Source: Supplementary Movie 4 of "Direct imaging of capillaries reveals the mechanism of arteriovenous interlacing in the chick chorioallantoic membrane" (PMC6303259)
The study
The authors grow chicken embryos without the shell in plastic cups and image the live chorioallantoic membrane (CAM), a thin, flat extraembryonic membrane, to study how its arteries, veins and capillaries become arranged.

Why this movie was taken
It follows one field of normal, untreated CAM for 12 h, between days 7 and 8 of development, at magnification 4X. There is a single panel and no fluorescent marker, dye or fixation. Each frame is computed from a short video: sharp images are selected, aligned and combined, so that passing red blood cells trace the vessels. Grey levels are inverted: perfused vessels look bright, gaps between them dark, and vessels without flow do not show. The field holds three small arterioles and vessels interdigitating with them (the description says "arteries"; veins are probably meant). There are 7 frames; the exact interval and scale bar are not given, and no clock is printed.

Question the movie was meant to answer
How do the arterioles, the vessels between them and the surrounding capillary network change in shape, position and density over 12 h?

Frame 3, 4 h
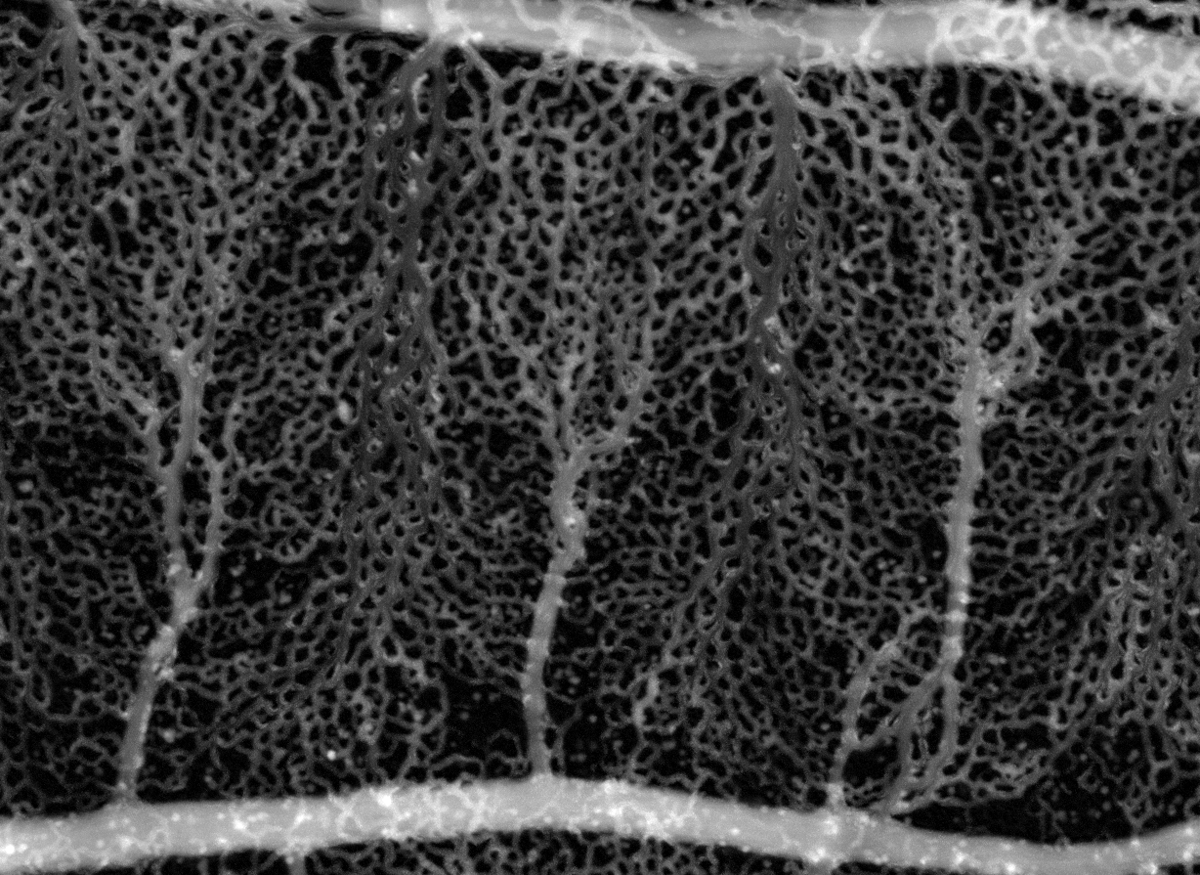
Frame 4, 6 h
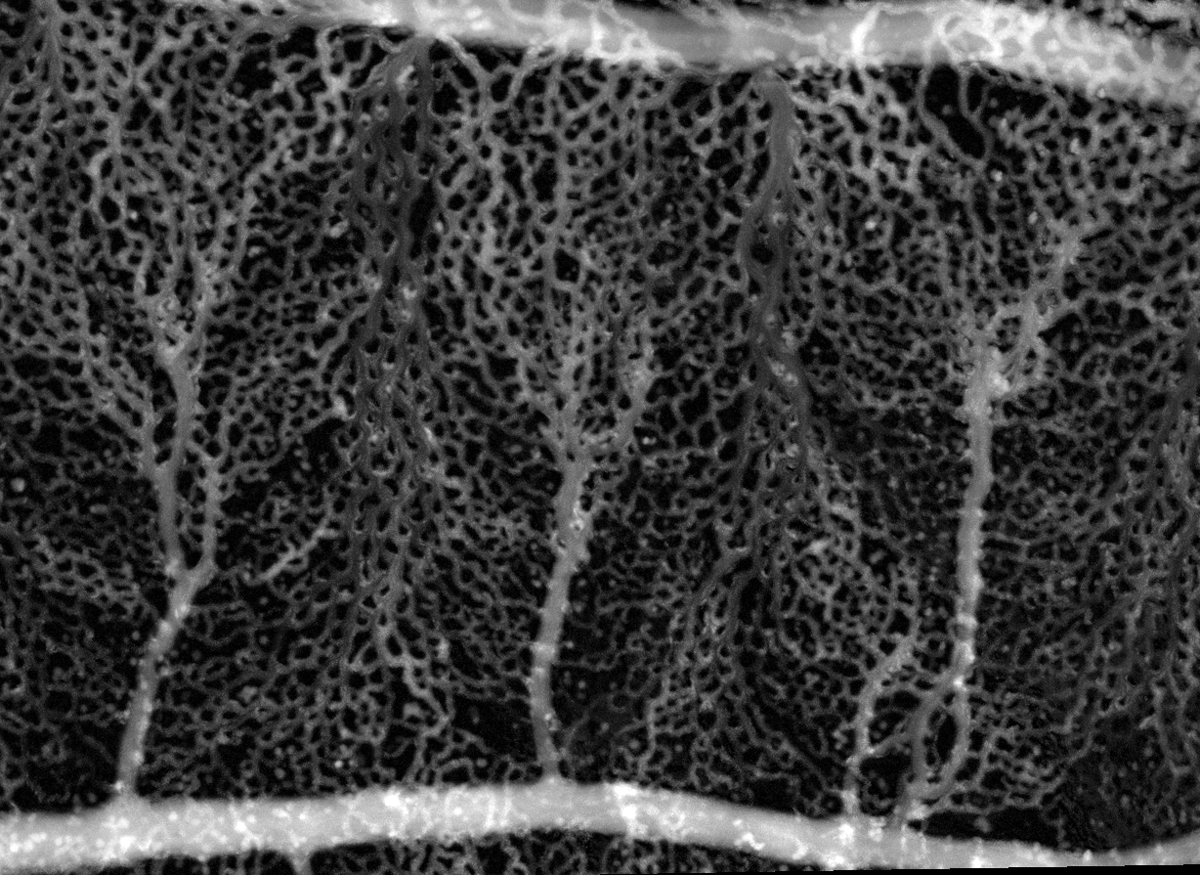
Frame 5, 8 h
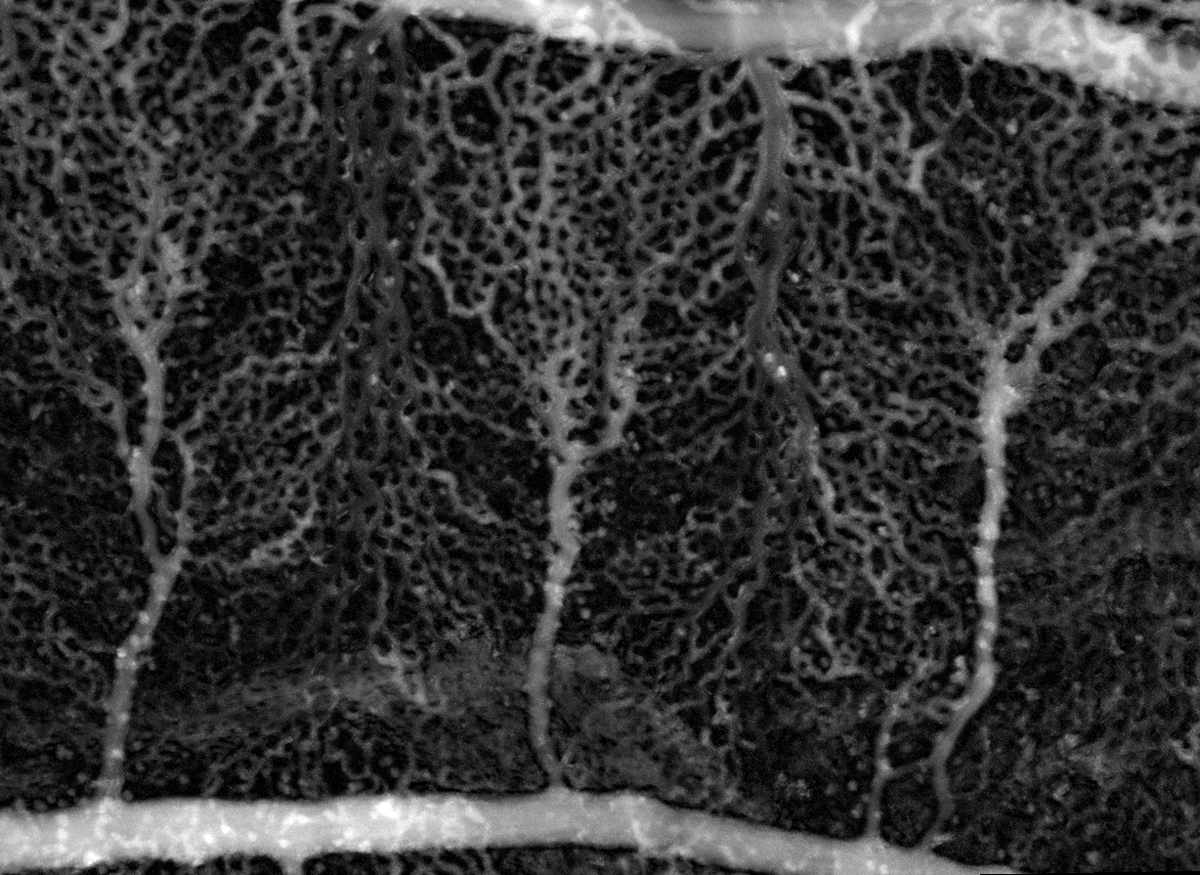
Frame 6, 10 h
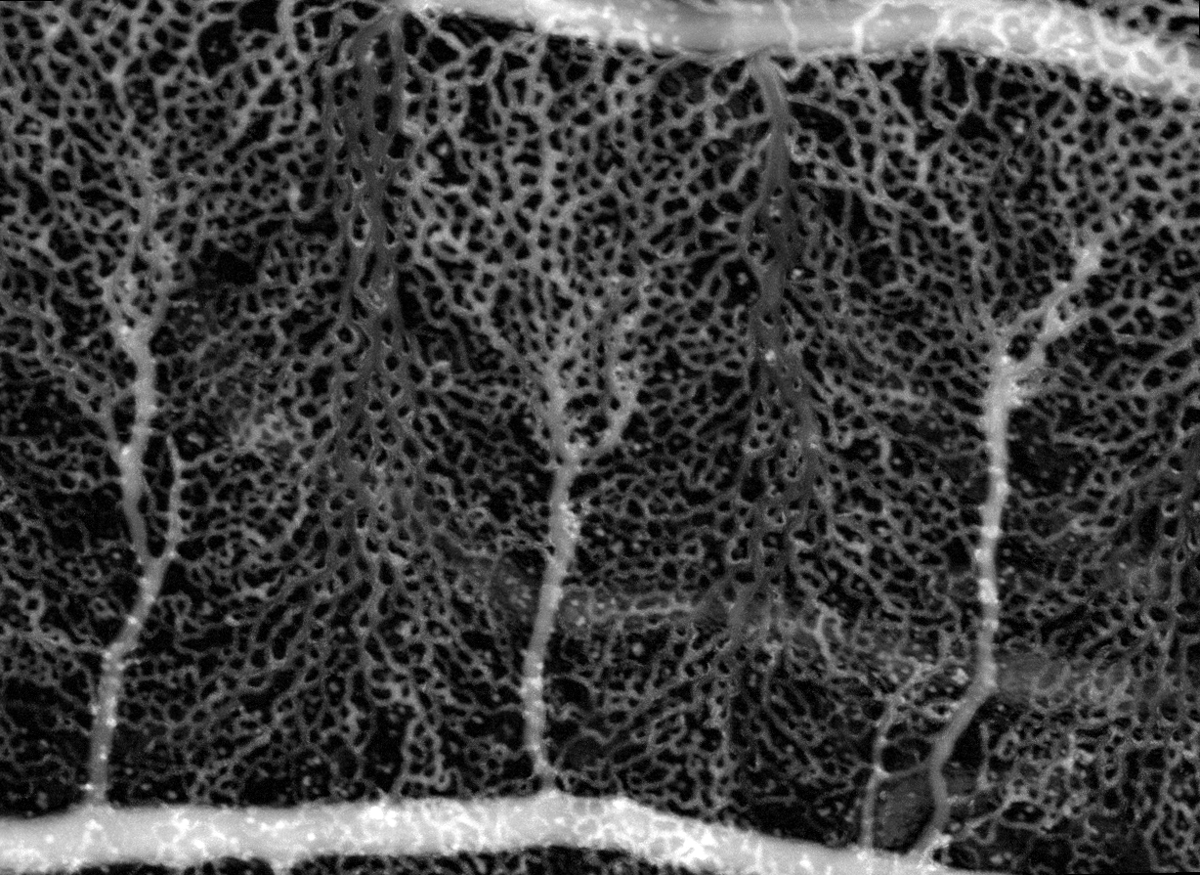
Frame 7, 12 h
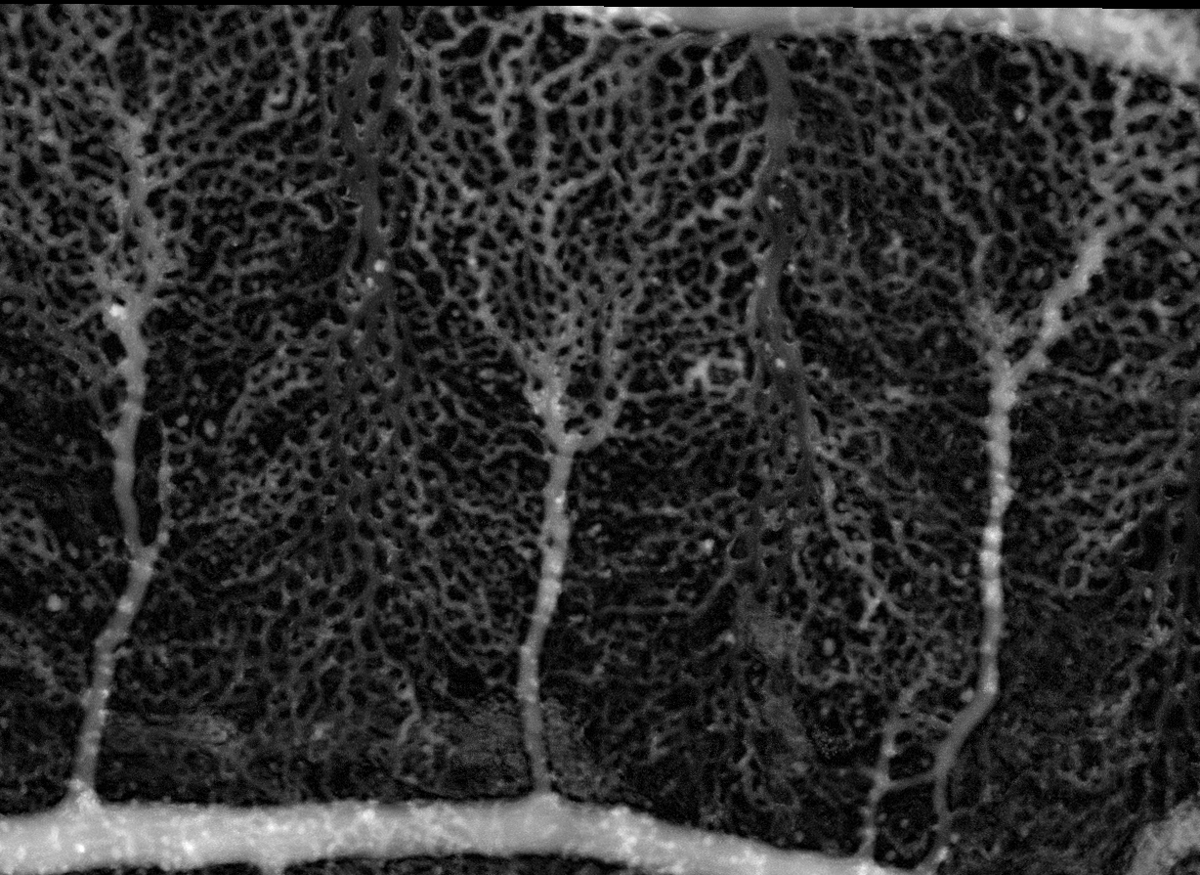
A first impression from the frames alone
An arteriole extends by recruiting an existing capillary path in line with its trunk. Seen: a central path stands out from the mesh beyond the left crown at 8 h, is a chain of channels with gaps at 10 h, and is an almost continuous thick tube at 12 h. The axis reaches about a third further from the feeding artery, more than tissue spread alone explains (about 12% along the arterioles). Inference: the conducting vessel advances by enlarging and merging capillaries. The new path continues the trunk axis although many other mesh routes were available, which suggests a directional rule such as the steepest pressure gradient toward the collecting vein. The tip advances within hours and with no visible sprout.

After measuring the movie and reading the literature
Arteriole tip lengthens by enlarging existing capillaries
In a living chick membrane, one small artery grew longer within hours when a capillary already carrying blood ahead of its tip widened into a tube while neighbouring routes stayed small or shrank, a remodelling process already described in this tissue.

What could not be tested comes first. No flow speed, pressure, depth, mural-cell or arterial-marker data exist for this field, and the proposed directional rule came out against the evidence.

The chick chorioallantoic membrane starts as a capillary mesh from which arterioles and venules are carved. The left arteriole does lengthen by taking over capillaries already there. With all frames registered on the mesh, its new axial path traces back to a perfused channel at 0-6 h. The straight-ahead route widens from about 1.1-1.25 to 1.70 times the mesh median, while a route 15 degrees to the left, at first as wide or wider, shrinks to 0.81. The rise survives changes of blur, window and noise, though it is weaker with the smallest window. Tissue islands beside the path fall from 6 to 2 while displaced corridors are unchanged, as merging of capillaries predicts.

The count is small. This is 1 of 3 arterioles in the movie. The central one fails the same test and the right one was judged only by eye. One arteriole in Movie 6 repeats it, from 1.06 to 2.10 in 7 h; Movies 9, 5 and 1 agree by eye.

Two details of the first reading fail: the path is not broken at 10 h, and the 'third' includes crown arms already wide at 0 h, so the new part is nearer one sixth. Tissue stretch of 10-12% is real but removed by registration. Most change falls in the worst-registered step, frames 4 to 5. Brightness of the trunk also rises then, so contrast contributes, but relative trunk width does not rise. Raw video of the field near 0 h shows no deep vessel beyond the crown; without depth imaging this is not final.

Direction is not explained. The winner here was neither the widest nor the most red-cell-rich route at 0 h, whereas in Movie 6 it was already the widest nearby. Movie 6's path bends from the last tip segment, and the source's flow map shows flow avoiding an arteriole tip.

The source paper states the general phenomenon but, in what I read and in Figs 2-5, not this case. The process was later described in the same tissue as coalescent angiogenesis (PMC8669669). What remains is one measured arterial example: real, but ordinary.

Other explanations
1. A deeper arteriole came into focus, about 5%. Against: channel traceable in the mesh plane from 0 h; no deep shadow in raw Movie 3. Not excluded without depth imaging. 
2. Contrast, blur or scaling alone, about 4%. For: relative trunk brightness also jumps at 8 h (1.21 to 1.67) and frames 5 and 7 are softer. Against: trunk width does not jump; blurring or adding noise to all frames keeps the rise, and displaced routes do not rise. 
3. Tissue stretch alone, about 2%. 10-12% growth exists but the change persists in registered coordinates. 
4. Flattening of the tip on the ectoderm (source Fig. 2: 15-30% wider): about 20% as a contributor, under 5% as sole cause, since it does not explain the shrinking rival route. 
5. Directional pressure rule: not supported. The winner was not the widest of the near-parallel routes at 0 h nor the richest in red-cell absorbance (0.166 against 0.251 for two routes to its right; crude). The Movie 6 path bends from the last tip segment; the right arteriole here runs oblique to its trunk; the central arteriole, with mesh straight ahead, did not extend.

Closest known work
Nearest: PMC8669669 (Nitzsche et al. 2021; opened by passages), chick CAM followed for 33 h. Same: preferential pathways arise in the capillary mesh, enlarge by coalescence and loss of pillars, and less perfused segments regress, without sprouting. Left as new here: only a single measured example at an arteriole tip, with one rival route losing calibre; the passages I read centre on a venous example, so even this may be covered elsewhere in it. 
PMC6303259 (source; opened): capillaries becoming arteries and arteriole progression, stated generally. 
PMC4138559 and PMC6026200 (search openings only): plexus remodelling in mouse yolk sac and zebrafish vein plexus. Chick yolk sac work on flow and arteries, from memory, was not found and not tested.

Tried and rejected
Failed scripts: first Movie 3 match (redone in 29); first robustness run gave no output (redone smaller in 45); right-arteriole fan stopped at the image edge, so it is judged by eye only. My earlier remark that width dips at 10 h is withdrawn: the dip appears with the first setting, not with four of the five other settings for the upper path (the fifth is flat), so an 8-10-12 h rise is plausible. Outer fan routes leave the perfused corridor and were not interpreted. Movies 1, 5 and 9 were not measured.

